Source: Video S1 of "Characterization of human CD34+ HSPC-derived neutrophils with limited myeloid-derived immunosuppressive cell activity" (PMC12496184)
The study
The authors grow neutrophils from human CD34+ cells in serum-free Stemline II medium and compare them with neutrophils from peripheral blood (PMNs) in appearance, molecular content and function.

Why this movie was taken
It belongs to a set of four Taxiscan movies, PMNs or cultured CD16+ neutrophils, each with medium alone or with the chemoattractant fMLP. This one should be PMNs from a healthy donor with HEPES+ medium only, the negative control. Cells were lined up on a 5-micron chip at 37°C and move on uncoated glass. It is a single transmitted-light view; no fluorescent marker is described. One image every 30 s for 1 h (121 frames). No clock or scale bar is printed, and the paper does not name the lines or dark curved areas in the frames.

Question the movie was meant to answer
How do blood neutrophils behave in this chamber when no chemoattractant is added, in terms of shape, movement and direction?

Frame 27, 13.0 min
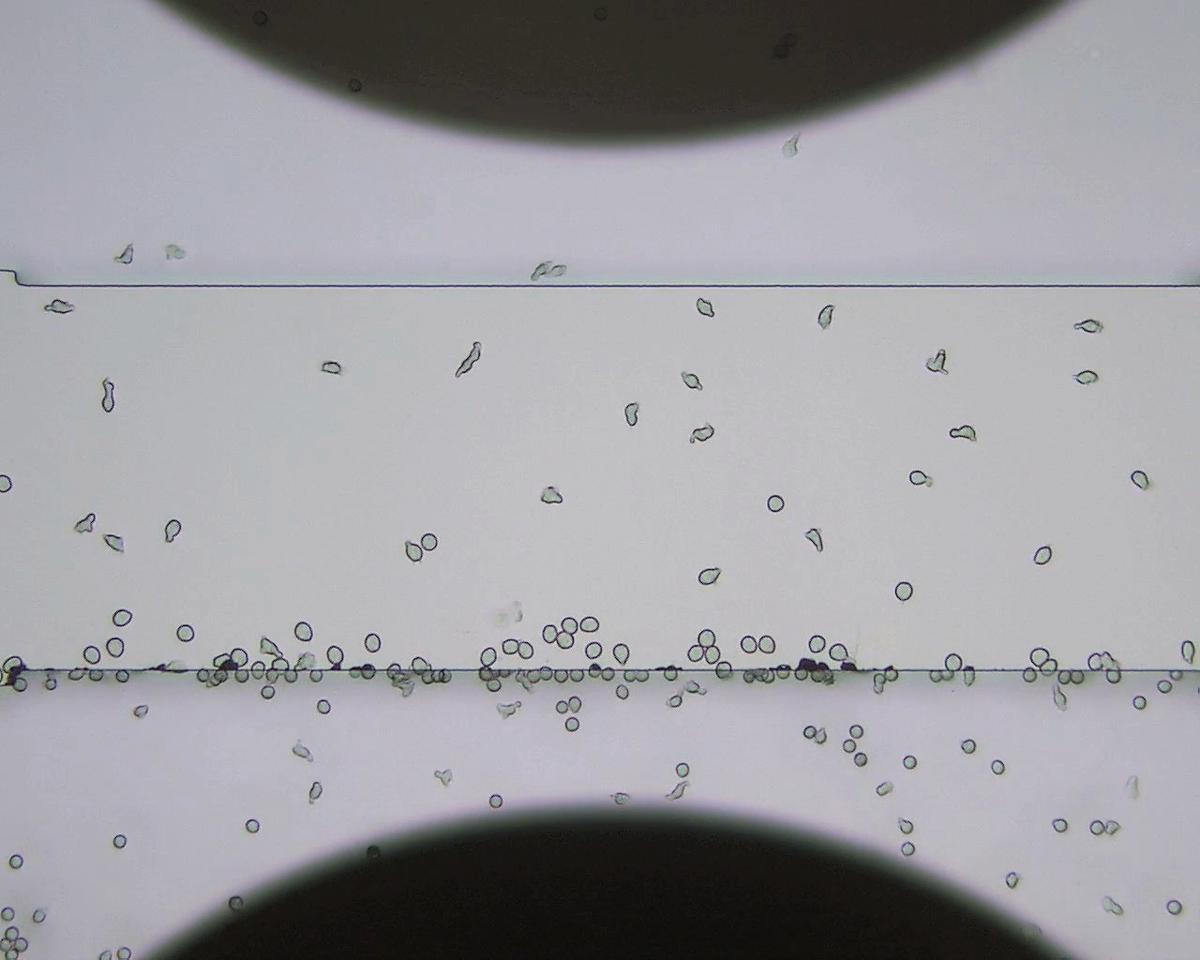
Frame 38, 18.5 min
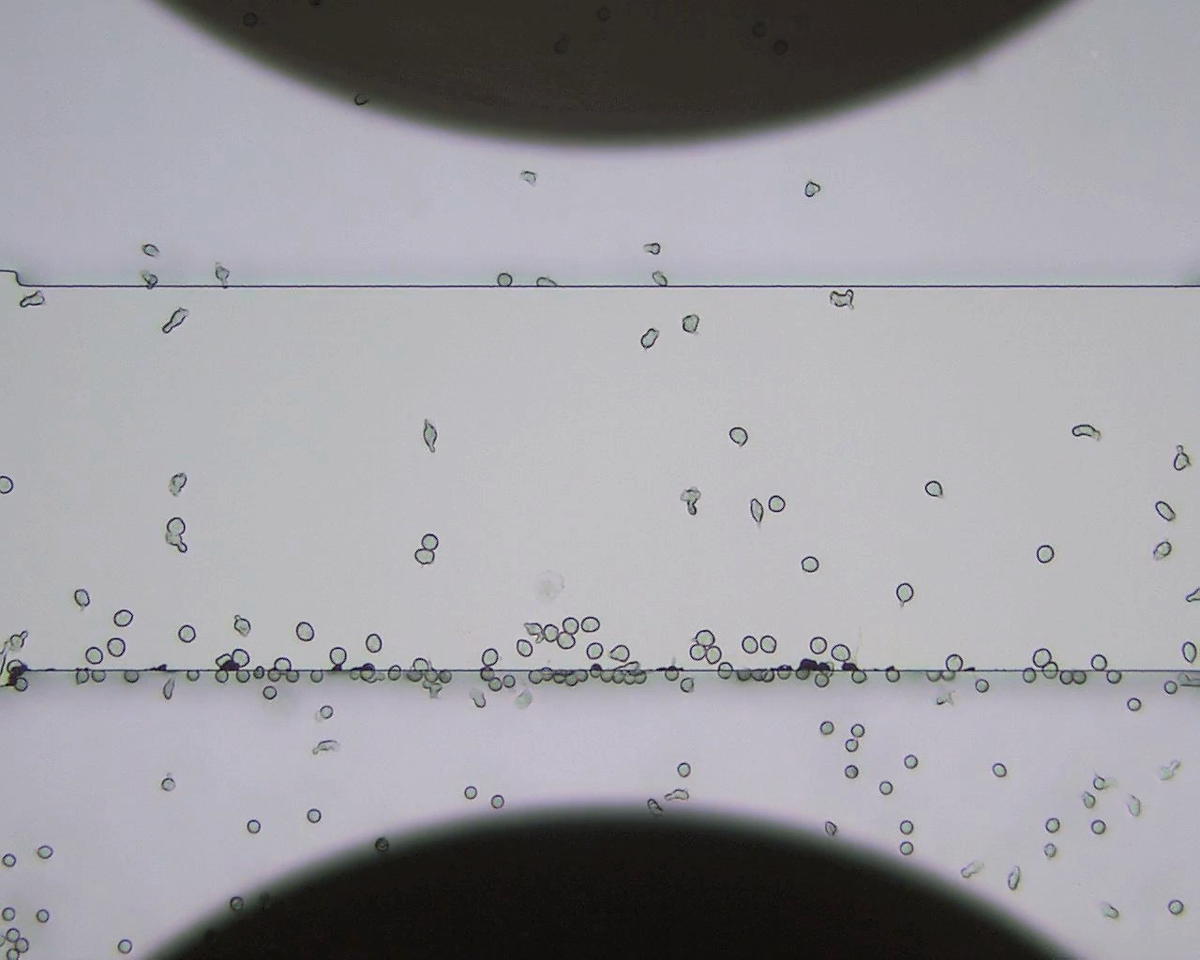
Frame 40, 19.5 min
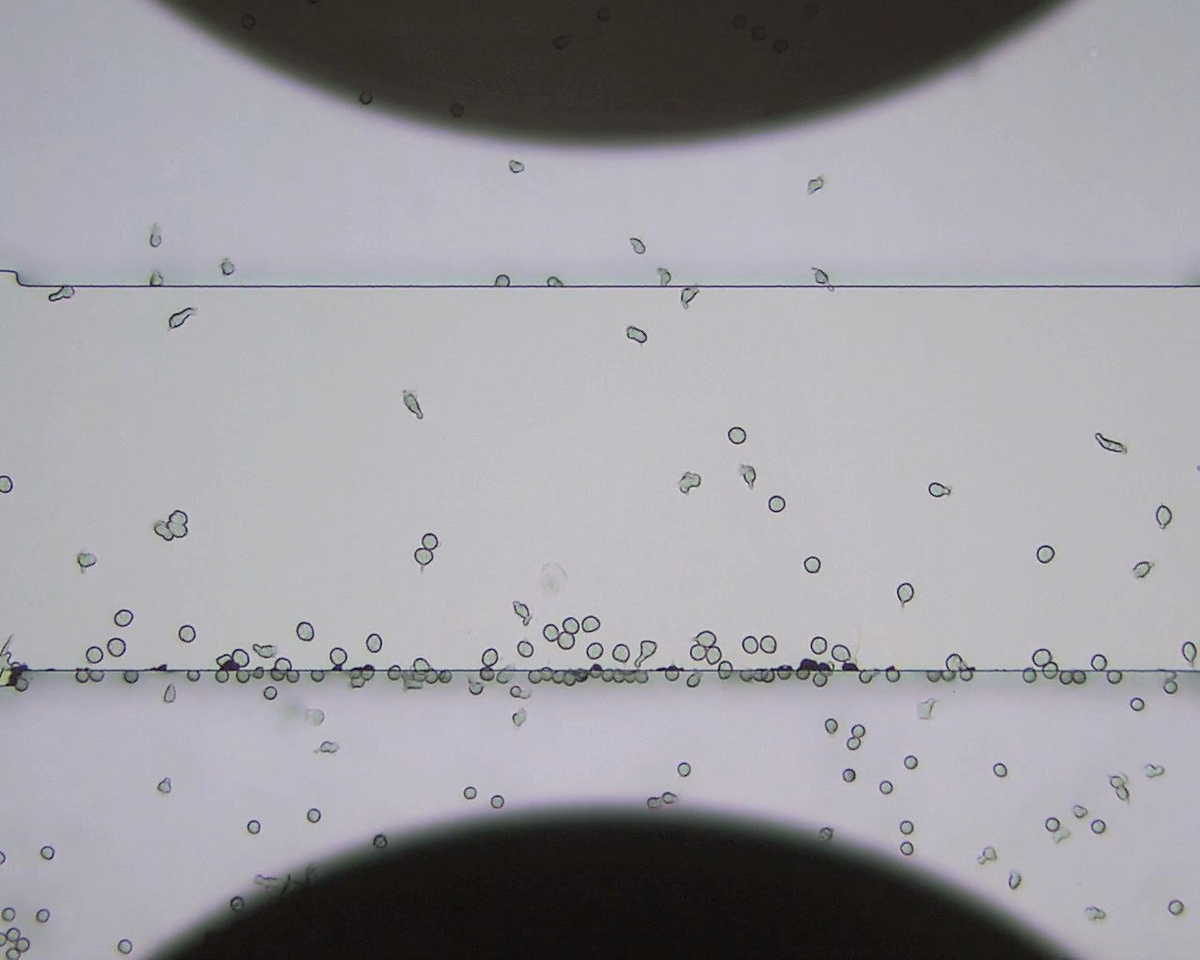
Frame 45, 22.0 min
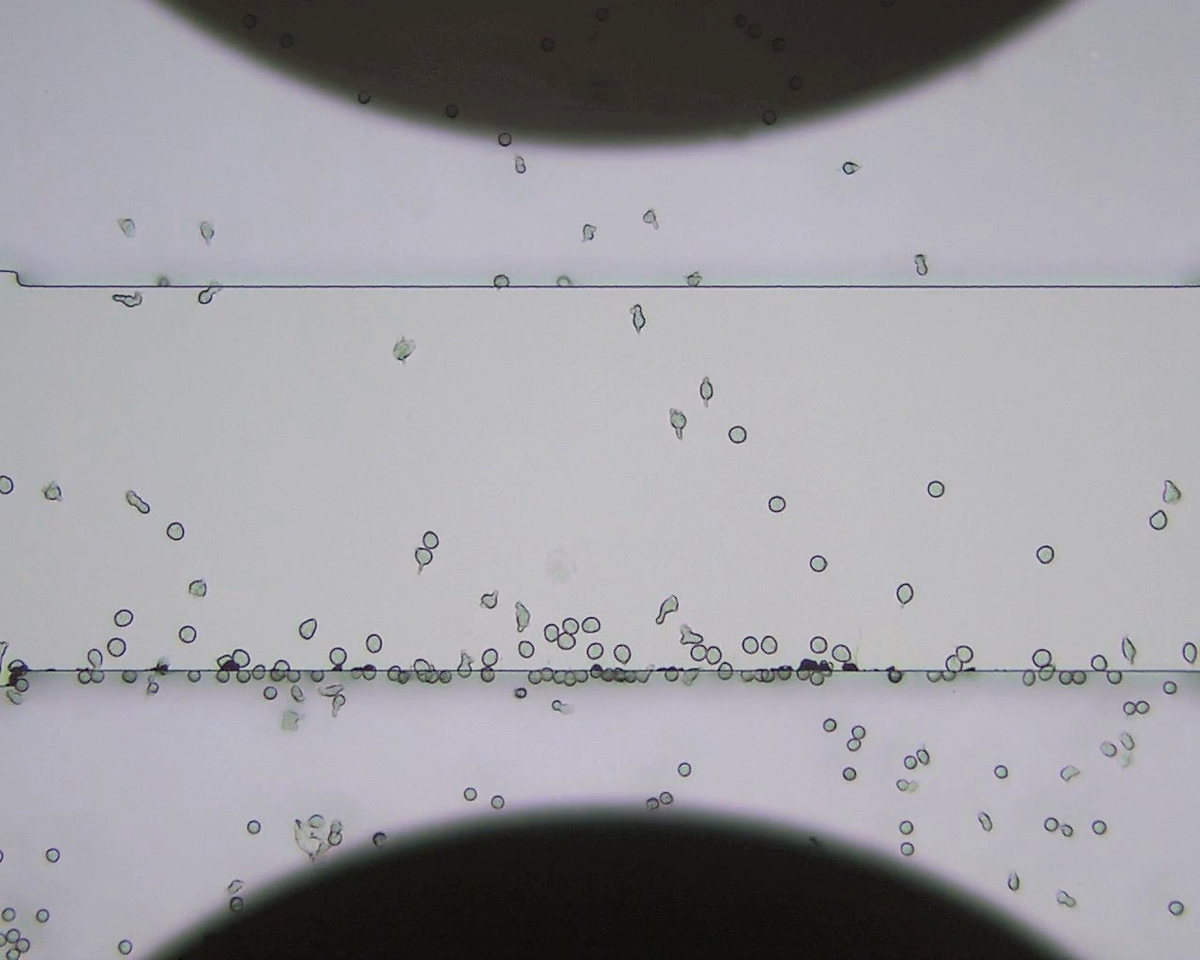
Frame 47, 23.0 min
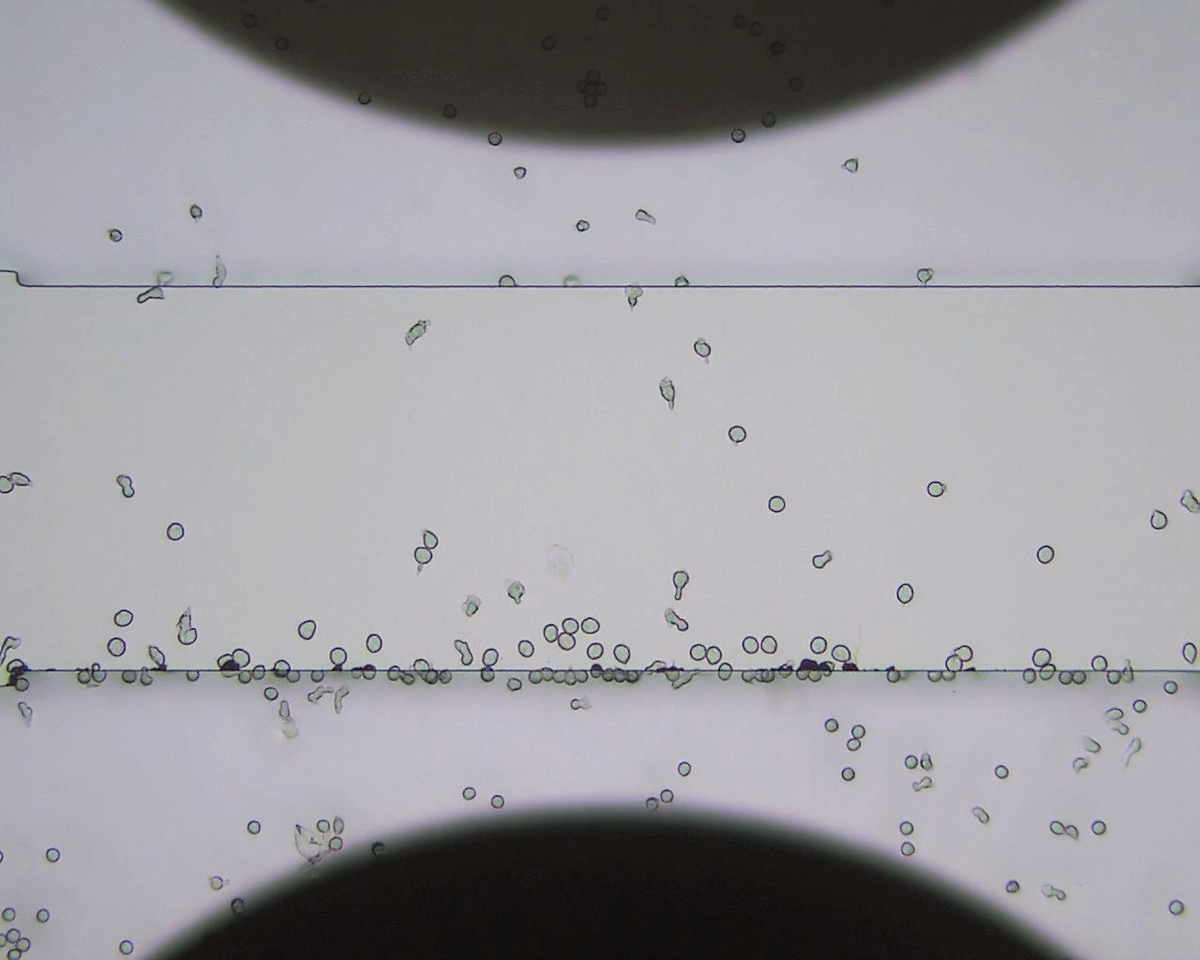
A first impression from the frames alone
A cell ghost glides inward and sideways for about 17 min, then parks for the rest of the hour. Frames: my notes call this body stationary, but compared sheet by sheet it is not. From about 6.5 to 24 min it shifts steadily sideways and inward by roughly seven cell diameters (by eye), perhaps a third of crawler speed or less. It then stays almost fixed until 60 min. Round neighbours do not move over the same time. It has almost no refractile outline, so it looks far thinner than any neutrophil here. Inference: it could be an extremely flattened cell or anucleate cytoplast that still crawls, a lysed ghost, or a cloud of released chromatin carried by slow flow. Known: neutrophils can lyse, release chromatin, or form motile cytoplasts. Steady travel followed by parking is not explained by the background.

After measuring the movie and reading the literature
The gliding "ghost" is probably a flattened live cell
One faint body that seemed to drift among blood neutrophils was seen forming from a single crawling cell that went thin; it then crept about 70 micrometres at roughly a third of its neighbours' net speed and stopped, while its edge kept changing for the rest of the hour.

Not testable here: no nuclear or membrane marker, no height measurement and no drifting debris to show flow. What follows says what the body does, not why.

The faint body is real. Between about 4.5 and 6.5 min one refractile crawler near the loading edge loses its dark outline in steps. Its dense area falls from 258 to 190, 132, 66 and 0 pixels over frames 10-14 while a translucent skirt appears round it. A neighbour touches it and leaves at unchanged size, and the shrinking core stays in place. So one cell turns into one faint body; no fragment is seen leaving.

It then creeps about 72 um in 17 min (scale assumed), 4.7 um/min net, against a median of 13 um/min in 58 crawler tracks. Its darkest rim lies on the travelling side in 25 of 27 clean frames, better than all 26 time-shifted pairings. In the parked phase there is no such relation (21 of 48). During frames 35-48 alone, however, the direction is so steady that the test cannot separate a true front from a constant bias. 

After about 28 min it makes little net movement but its edge still changes: 10 of 19 clean pairs exceed a level reached by 0 of 206 pairs in empty areas. "Parks" is right; an inert "ghost" is not.

Two of my earlier statements did not survive checking. First, a 2.5-fold larger area came from unequal thresholds; at a common threshold it is 1.2-fold, so the true gain lies somewhere in between. The body is clearly fainter, but retained volume is not shown. Second, the similar body in mmc9 was not seen forming from a whole cell: the full-sized cell there walks away. That body does stay for the hour with an active edge (86 of 96 pairs). The whole sequence therefore repeats in 0 of 3 comparable movies, and part of it in 1.

Best reading: a living leukocyte that flattened and stayed whole (0.75), probably a neutrophil. A cytoplast, or a cell that lost content in place, keeps 0.15, helped by the modest area and by falling darkness. Passive drift keeps 0.05.

The source paper's text passages, Fig 3 and Figure S5 do not report or plot it. Low adhesion of blood neutrophils in medium (Fig 3B) is compatible with a rare adherent cell, no more. Nearest print is PMC10418979, where a subset of stimulated human neutrophils flattens on glass at constant volume. What remains is one unstimulated cell followed through crawl, flatten, creep and stop: a new case of a known kind. A nuclear dye plus interference reflection imaging would decide it.

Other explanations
- Anucleate cytoplast or cell that lost content, 0.15. For: faint, motile, no visible nucleus, area not clearly larger, darkness declines. Against: no core fragment leaves; core shrinks in place; neighbour does not grow. Nuclear loss in place is untested.
- Other leukocyte (monocyte, eosinophil), about 0.15 in all, inside the whole-cell reading. For: such cells spread and crawl slowly (general knowledge). Against: precursor was sized like its neighbours. Untested without a marker.
- Early NETosis, 0.04 (overlaps the whole-cell reading). Spreading precedes it (PMC10418979); no swelling or release seen in about 46 min after the glide began slowing.
- Lysed ghost or chromatin carried by flow, 0.05. Against: rim leads travel (25 of 27), path turns down then up, edge activity after stopping. For: no free-debris flow control could be run; round cells may be pinched.
- Chip or lens mark, <0.01: it forms from a cell, moves and deforms.

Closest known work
Nearest: PMC10418979 (passages opened): human neutrophils on glass with PMA or A23187; a 'type 2' subset spreads within 30 s, height falls, volume almost unchanged, segmented nuclei kept. Same: a flat subset. Differs: activators, staged images, no creeping or stopping. Left as new: one unstimulated cell followed through crawl, flatten, creep and stop.
- PMC6471475 (passages opened): review; neutrophils go from spherical to flat within 100 s. No later creep.
- PMC3086868 (passages opened): fish keratocytes at high adhesion are large, slower, with protrusion waves. Other cell type, still crawling.
- PMC7005776 (passages opened): beta2-integrin-dependent spreading and crawling, mouse neutrophils, coated surface.
- PMC13419584 (passages opened): motile neutrophil cytoplasts in mouse lung, 1.2x faster than nucleated cells; this body is slower than its neighbours.
- PMC9563996 (abstract only): Dictyostelium switching between amoeboid and fan-shaped modes.

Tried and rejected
- My first statement of 2.5x spread area: not upheld at a common threshold (1.2x).
- My first statement that a dark cell flattens in mmc9: withdrawn. The full-sized dark cell there (235-237 px) walks away at f8-f12; only small dark spots of 36-93 px sit where the flat body appears.
- Keratocyte-like claim from f35-48: not separable from constant bias.
- Chip-edge drift registration: outliers, discarded.
- Automatic census of faint cells: misses known bodies (mmc9 in 1 of 31 samples), not used for frequency or absence.
- Integrated darkness as mass: confounded by focus and refraction.
- Static round cells as activity control: their outlines dominate the signal, so empty boxes were used.
- mmc9 empty boxes also exceed 12 in 4-5 of 96 pairs, so the body's 86 of 96 includes a small background.

